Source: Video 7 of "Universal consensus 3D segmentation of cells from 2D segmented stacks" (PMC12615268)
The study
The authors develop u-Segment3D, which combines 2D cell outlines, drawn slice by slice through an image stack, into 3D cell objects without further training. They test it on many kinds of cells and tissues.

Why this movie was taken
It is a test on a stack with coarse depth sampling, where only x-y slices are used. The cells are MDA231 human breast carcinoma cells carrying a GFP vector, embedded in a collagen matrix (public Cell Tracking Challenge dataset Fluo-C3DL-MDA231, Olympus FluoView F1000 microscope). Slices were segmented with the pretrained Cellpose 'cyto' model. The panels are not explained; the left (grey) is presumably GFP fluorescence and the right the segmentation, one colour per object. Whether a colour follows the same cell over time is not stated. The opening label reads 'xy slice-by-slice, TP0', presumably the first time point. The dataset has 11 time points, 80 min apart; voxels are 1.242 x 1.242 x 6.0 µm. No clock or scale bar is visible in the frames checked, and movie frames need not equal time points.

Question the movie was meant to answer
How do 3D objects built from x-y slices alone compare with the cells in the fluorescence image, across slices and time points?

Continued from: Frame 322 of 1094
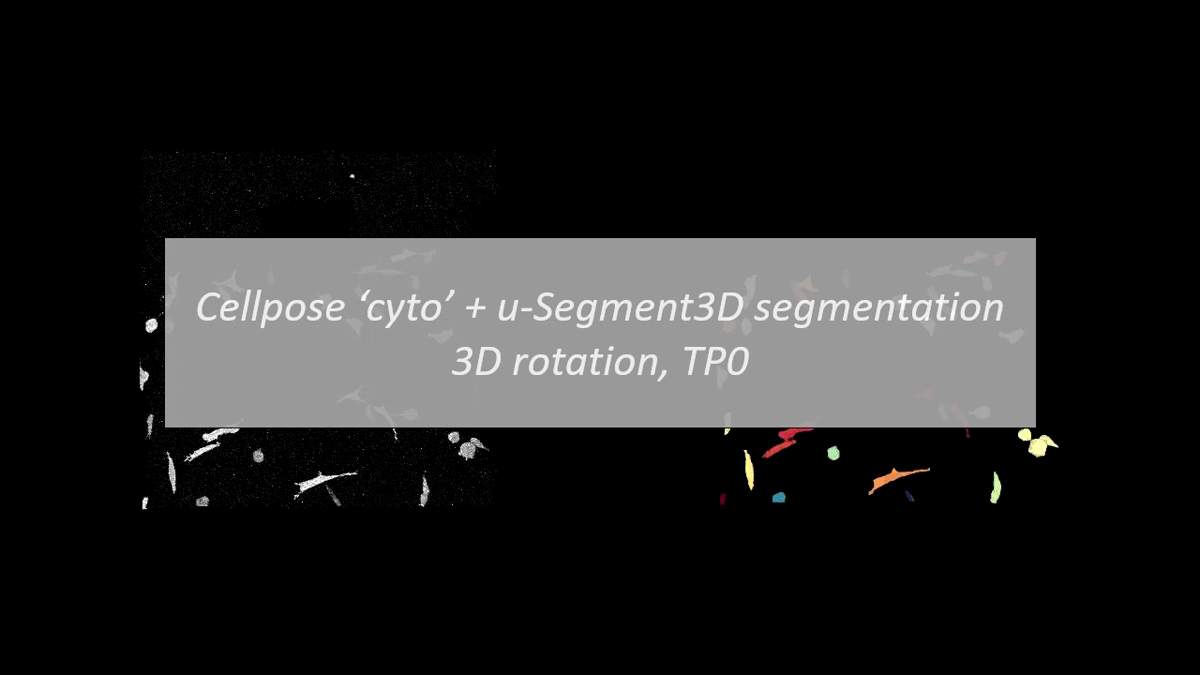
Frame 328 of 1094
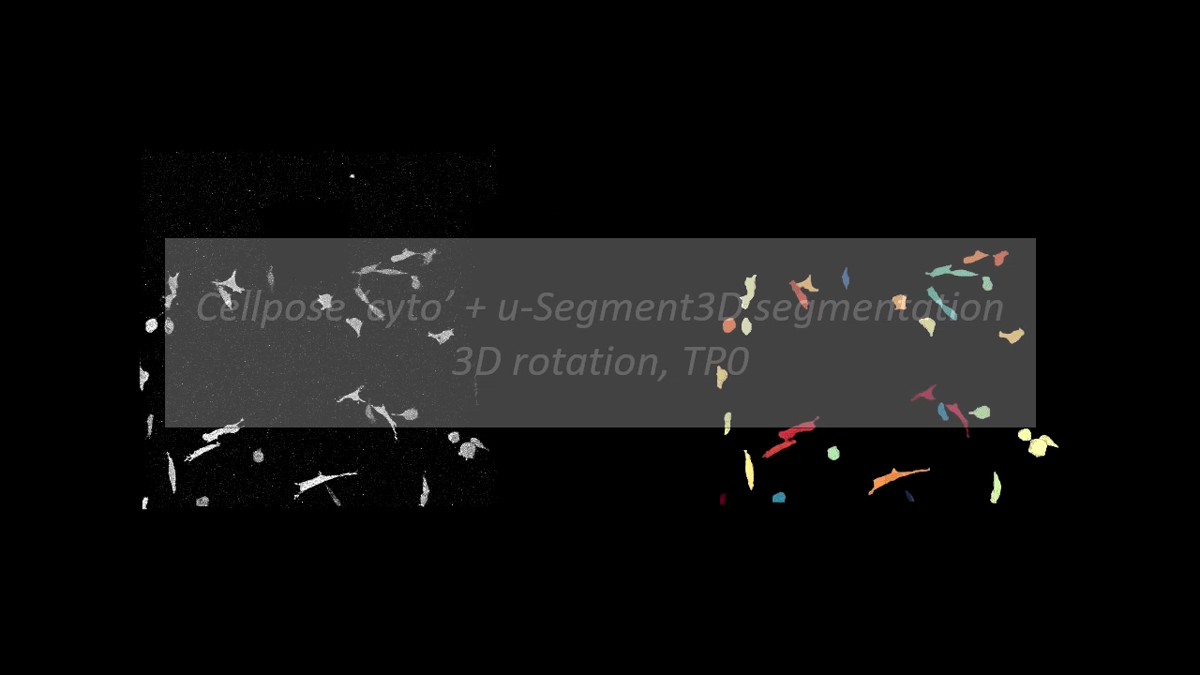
The MDA231 cells did not visibly change. Those hidden by the title reappear with the same shapes and positions, confirming that their earlier fading came from the overlay. Rotation has still not begun, so this says nothing about motility or depth.

The clearing view raises two points for the rotation to test. The star-shaped cell at the upper left has bright, tapering arms, but a dimmer limb runs below it, and the segmentation gives them two differently coloured masks. The difference in GFP brightness suggests two cells overlapping in projection, although one branched cell with less cytoplasm in that limb could look similar.

Near the right edge of the volume, a very faint, thin GFP streak has no visible mask. It could be a dim cell or protrusion cut off by the edge of the imaged volume, in which case the segmentation misses it, or it could be an edge artefact.

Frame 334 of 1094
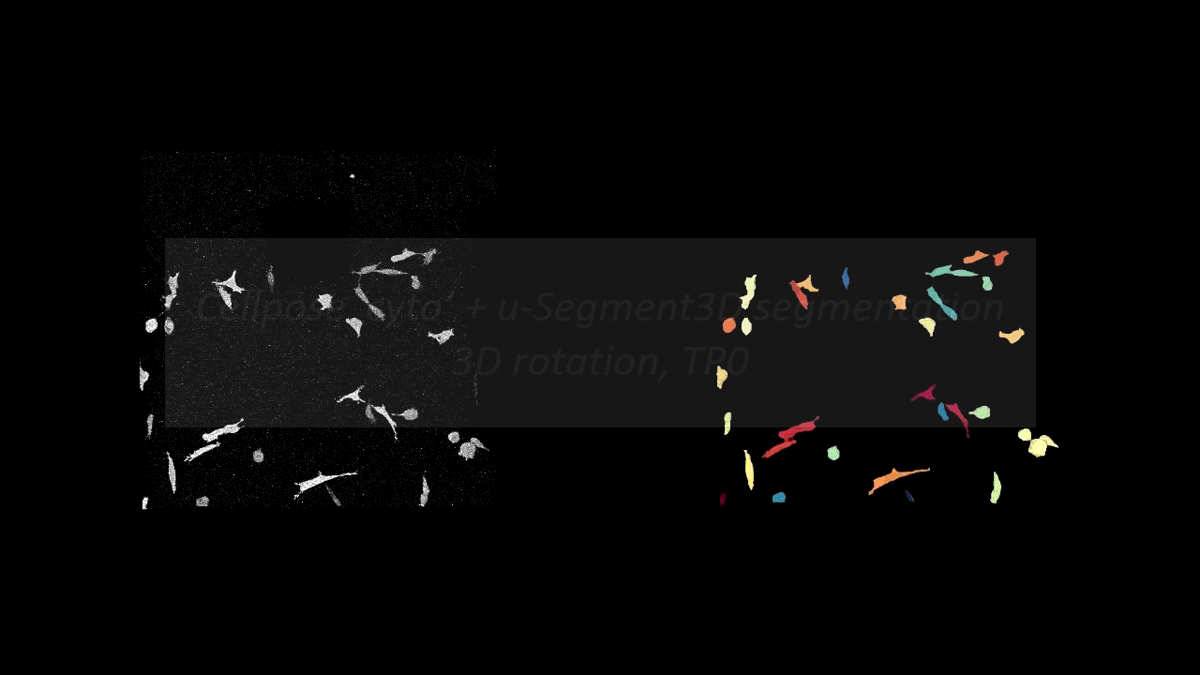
The MDA231 cells did not visibly change. Every rounded body, spindle and branched cell keeps its place and outline as the title fades almost completely, and the volume has not begun to turn. The interval therefore adds nothing about migration, protrusion or depth, and the cells' apparent gain in contrast is not a rise in GFP.

The clearer view does bear on the faint streak near the right edge, noted earlier as a possible unmasked cell. Here it is grainy and lies along a border where the background specks stop, which by itself would suit an edge effect. In the slice scan, however, it was clearly brighter than the background in only a few neighbouring planes, and it shifted along the border from one plane to the next. An edge effect should recur in every plane, so a dim cell or thin protrusion at that border, missed by the segmentation, is the better reading. How much of it continues beyond the border cannot be seen.

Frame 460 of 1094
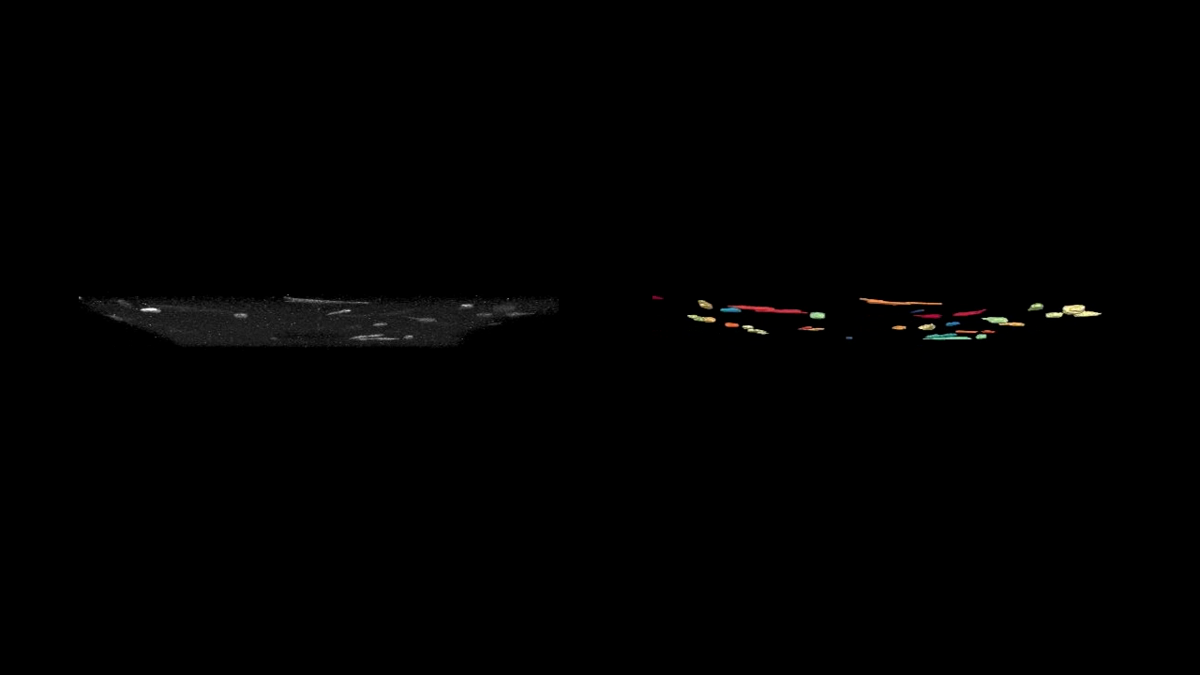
The MDA231 cells did not visibly change; the first-time-point volume has tilted nearly edge-on, exposing how the cells are arranged in depth. They occupy several layers of the gel, with spindles and branched cells lying mostly parallel to the slices. The crescent-shaped cell and its elongated neighbour sit at different heights, and the oblique spindle separates from the long branched cell, so these apparent contacts came from projection. The V-shaped group's arms stay at nearly the same height, supporting its flat lie. The two rounded cells and the wedge-shaped one stay close together, so whether they touch is unresolved.

Even rounded cells now look like thin discs. I expected stretching in depth instead, but the slab is so thin that the renderer probably shows 6 µm slices as if spaced like x-y pixels, so this is not evidence of spread cells. Ridged masks mark joined slices. The faint streak turns with the volume, as anything inside it would, so this tilt does not decide between a dim cell and an edge effect.

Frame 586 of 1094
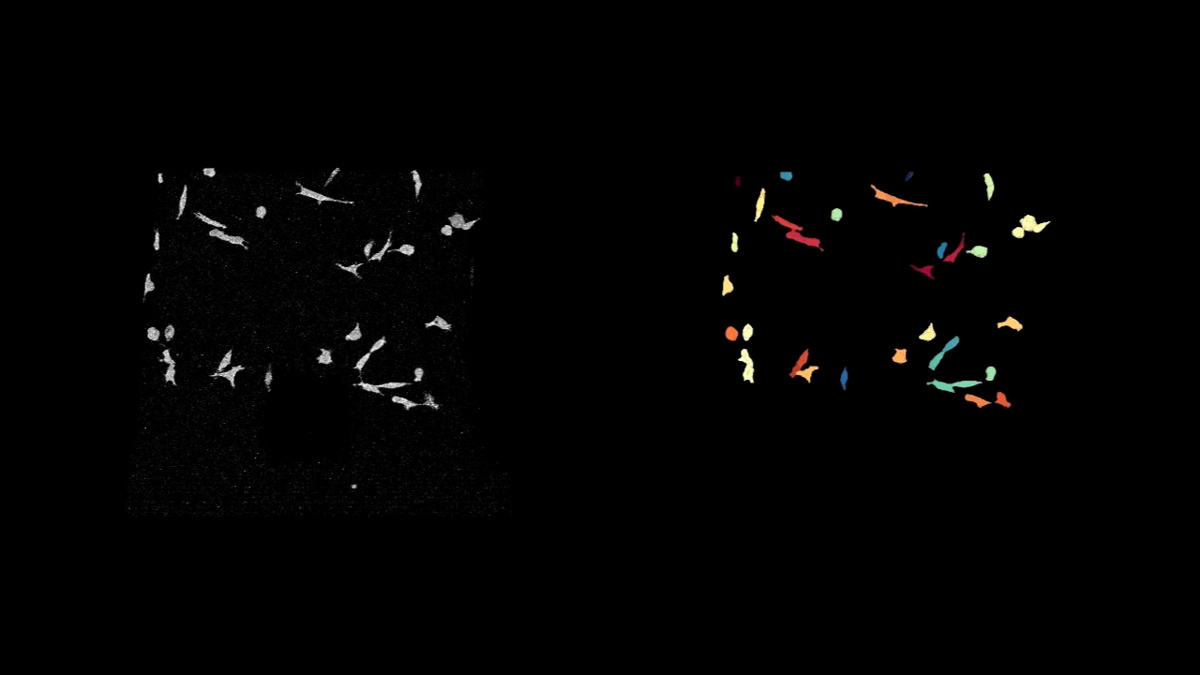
The MDA231 cells did not visibly change; the first-time-point volume has turned from edge-on to its opposite face, so their arrangement is now mirrored. Cells toward one end look smaller only because of perspective, and the thin discs regain rounded or spindle outlines.

The reverse view helps separate real continuity from overlap. The crescent and its elongated neighbour look adjacent again despite lying at different depths, so projection alone makes that pair. In the V-shaped group, whose arms are nearly level, the GFP strand still links the arms while the masks leave a gap. It is probably a thin cytoplasmic protrusion, though GFP cannot show whether it belongs to one cell or joins two. The star-shaped cell and its limb stay together through the turn, which weakens my suggestion of two cells overlapping in projection: they could be one split cell or two touching cells.

A compact GFP spot beyond the speck-free area has no mask. It keeps its place as the volume turns and could be a cell fragment or debris.

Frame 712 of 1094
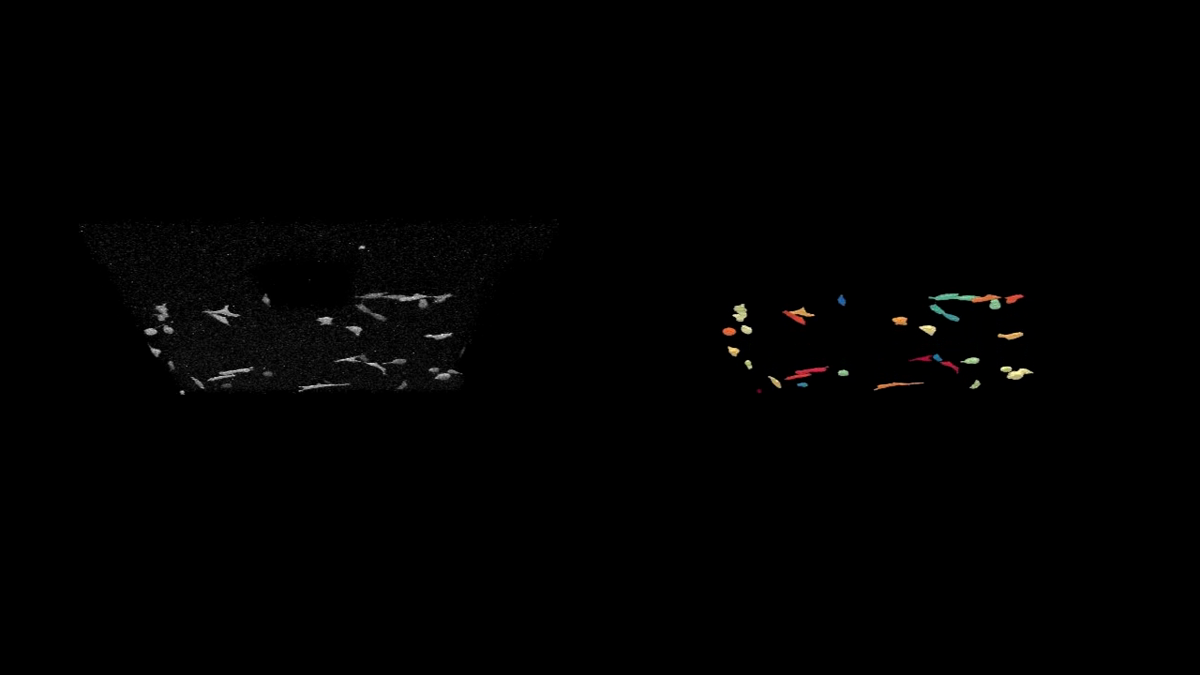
The MDA231 cells did not visibly change; the first-time-point volume has turned through edge-on and now tilts the opposite way, so the cells' shifts relative to one another report depth, not migration.

This second edge-on pass helps with the cluster of two rounded cells and a wedge-shaped one. The smaller rounded cell and the wedge sit at one level with a gap between them, while the larger rounded cell lies at another, as in the slice scan, where it had largely faded before the other two became bright. So the smaller rounded cell is a separate body rather than a wrongly split piece; whether the wedge touches the larger cell is still open. Conversely, one arm of the V-shaped group now seems to run into the spindle beside it, forming a false chain: the two lay at different heights edge-on.

The star-shaped cell and its limb still stay together, so they probably share a level and truly abut, as one split cell or two in contact. The faint streak at the border now shows as a thin oblique line with its own slope, supporting a dim, unmasked cell or protrusion. The compact GFP spot remains unmasked, and cytoplasmic GFP cannot tell a fragment from a small cell.

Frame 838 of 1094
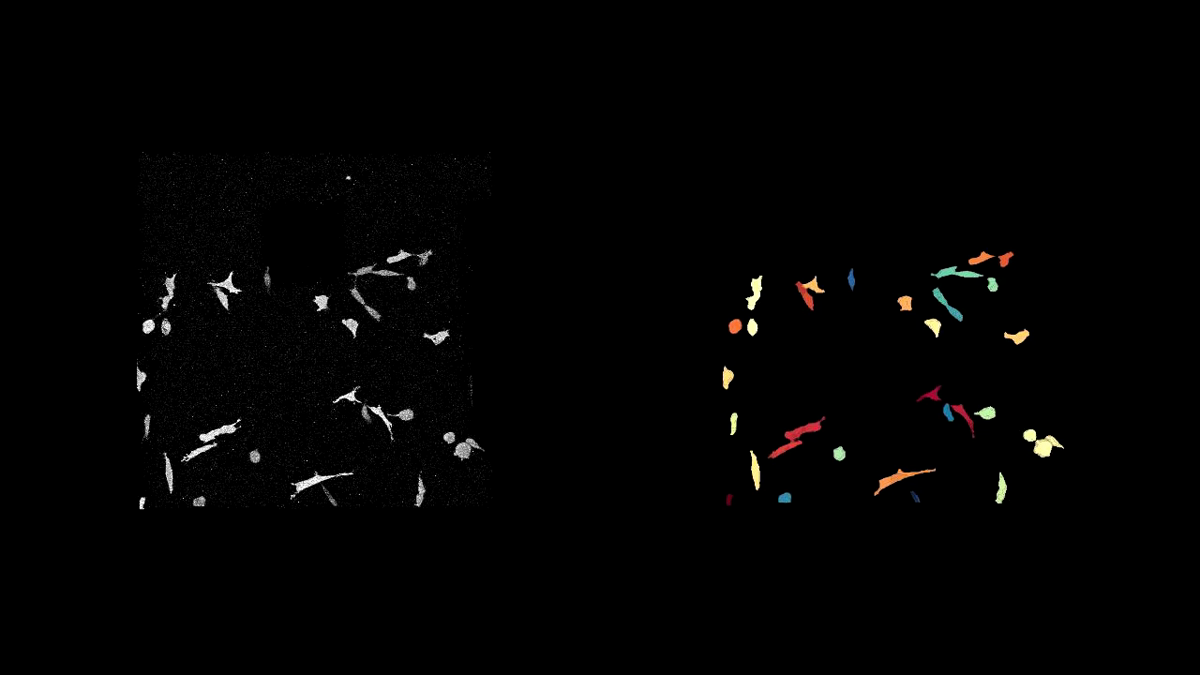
The MDA231 cells did not visibly change; the first-time-point volume has completed its turn and now rests face-on. The star-shaped, branched and clustered cells regain their original arrangement, so their excursions came from viewpoint rather than migration through collagen.

The return settles one relationship: the V-shaped group's upper arm pulls clear of the neighbouring spindle in both views, confirming that the chain was only apparent. The paired spindles near the bottom stay side by side through the tilt, so they probably share a level, perhaps following the same collagen track. Whether they touch is unclear.

Some bodies along the left border have flat outer sides in both views, probably because the imaged volume cuts through them, so those shapes are not evidence of spreading. The still unmasked GFP spot is only about a third as wide as the rounded cells, which favours a cell fragment or debris over an intact cell without proving it.

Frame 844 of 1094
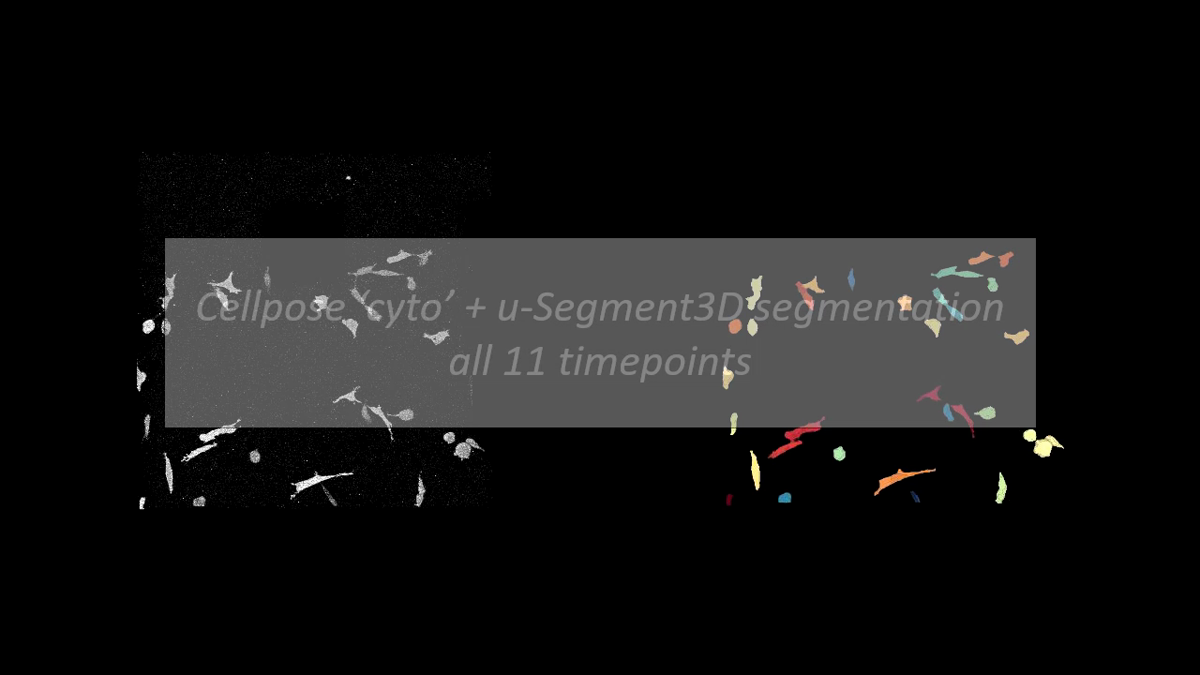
The MDA231 cells did not visibly change: every body below the rising title keeps its shape and place, and those beneath it only look paler, which is not a loss of GFP. The title announces all 11 time points, so the movie is about to follow the cells through biological time, about 13 hours at 80 min per step. Until now everything shown has been one moment.

Time can test what rotation could not. The paired spindles carry masks of nearly the same hue and could be one merged object; if they are separate cells, they may part. The star-shaped cell and its limb might likewise separate or move as one. In other work, such cells crawl through collagen at very roughly 10 to 30 µm per hour, so one step could carry a cell about its own length, making matches between time points uncertain. The small unmasked GFP spot, if debris, should not crawl or change shape actively, though the gel could carry it.

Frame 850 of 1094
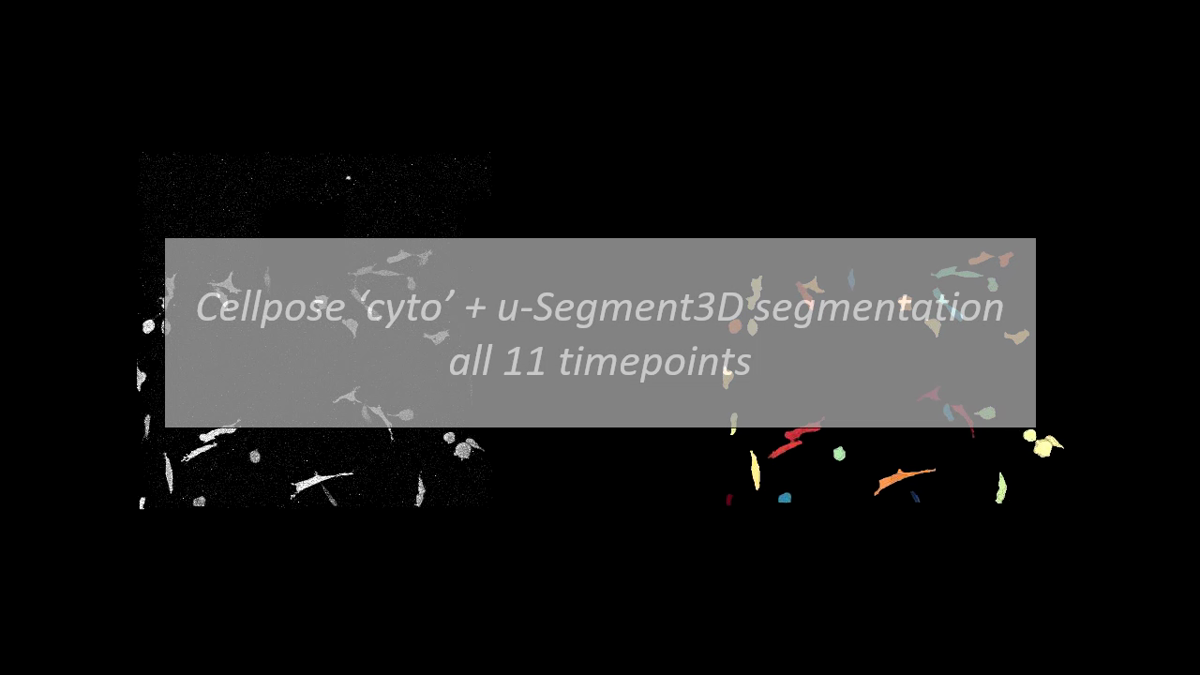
The MDA231 cells did not visibly change. The long branched cell, the spindles and the compact cells below the title keep their outlines, and the cells beneath it fade only because the banner is becoming more opaque. The first time point is still being held, so no migration, division or loss of GFP can be inferred.

The uncovered cells give a baseline for the time series. In the cluster near the right border, the wedge-shaped member tapers to a point in both the GFP and the mask, so it is probably spreading or extending a protrusion into the collagen, unlike its two rounded neighbours. If that point lengthens and its cell body follows, it would be a leading protrusion. If it shortens as the body moves away from it, it would be a trailing tail. A single moment cannot distinguish these.

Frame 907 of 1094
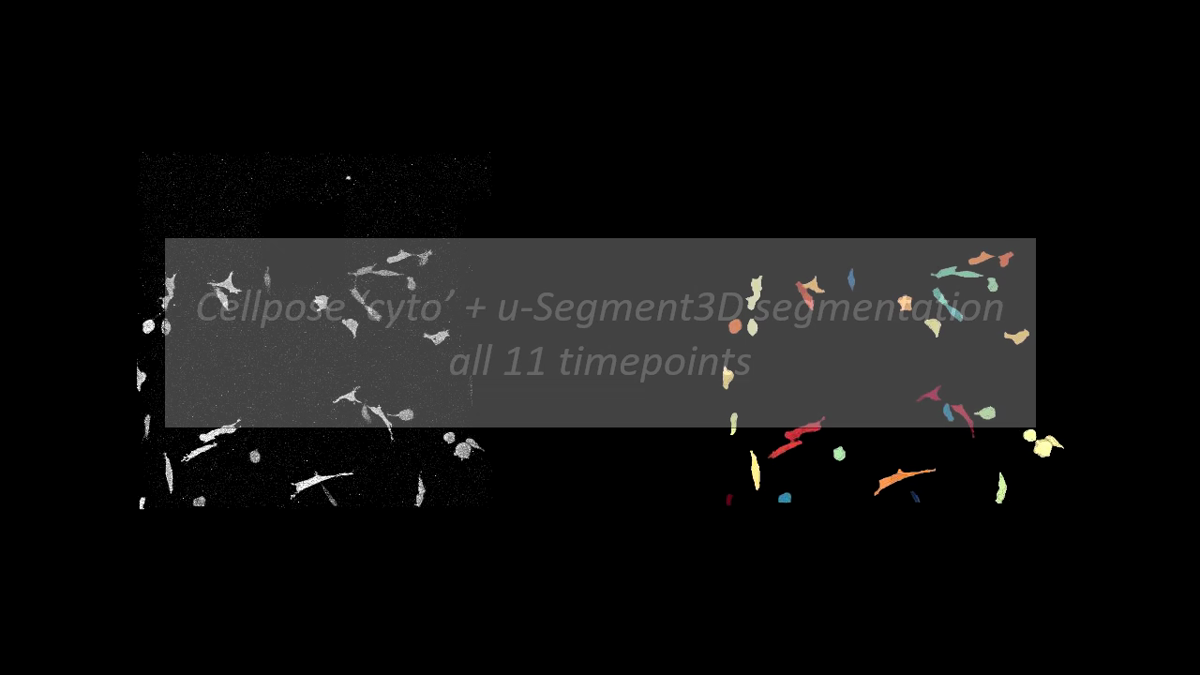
The MDA231 cells did not visibly change. Those behind the title reappear with the same shapes, positions and masks as it thins, so the first time point is still being held and no migration, protrusion or division can be read from this interval.

The rounded cells raise a question that the time series could answer. Some may be in mitosis, since adherent cells round up to divide, while others may simply be poorly spread on collagen; GFP filling the cytoplasm shows no chromosomes to tell these apart. In culture, MDA231 cells typically take a day or more to double and stay rounded in mitosis for roughly an hour. With 80 min between time points, a dividing cell should be round in one or two at most, then be replaced by two smaller neighbours. A cell that stays round longer is more likely weakly adherent, moving in a rounded mode, or unhealthy.

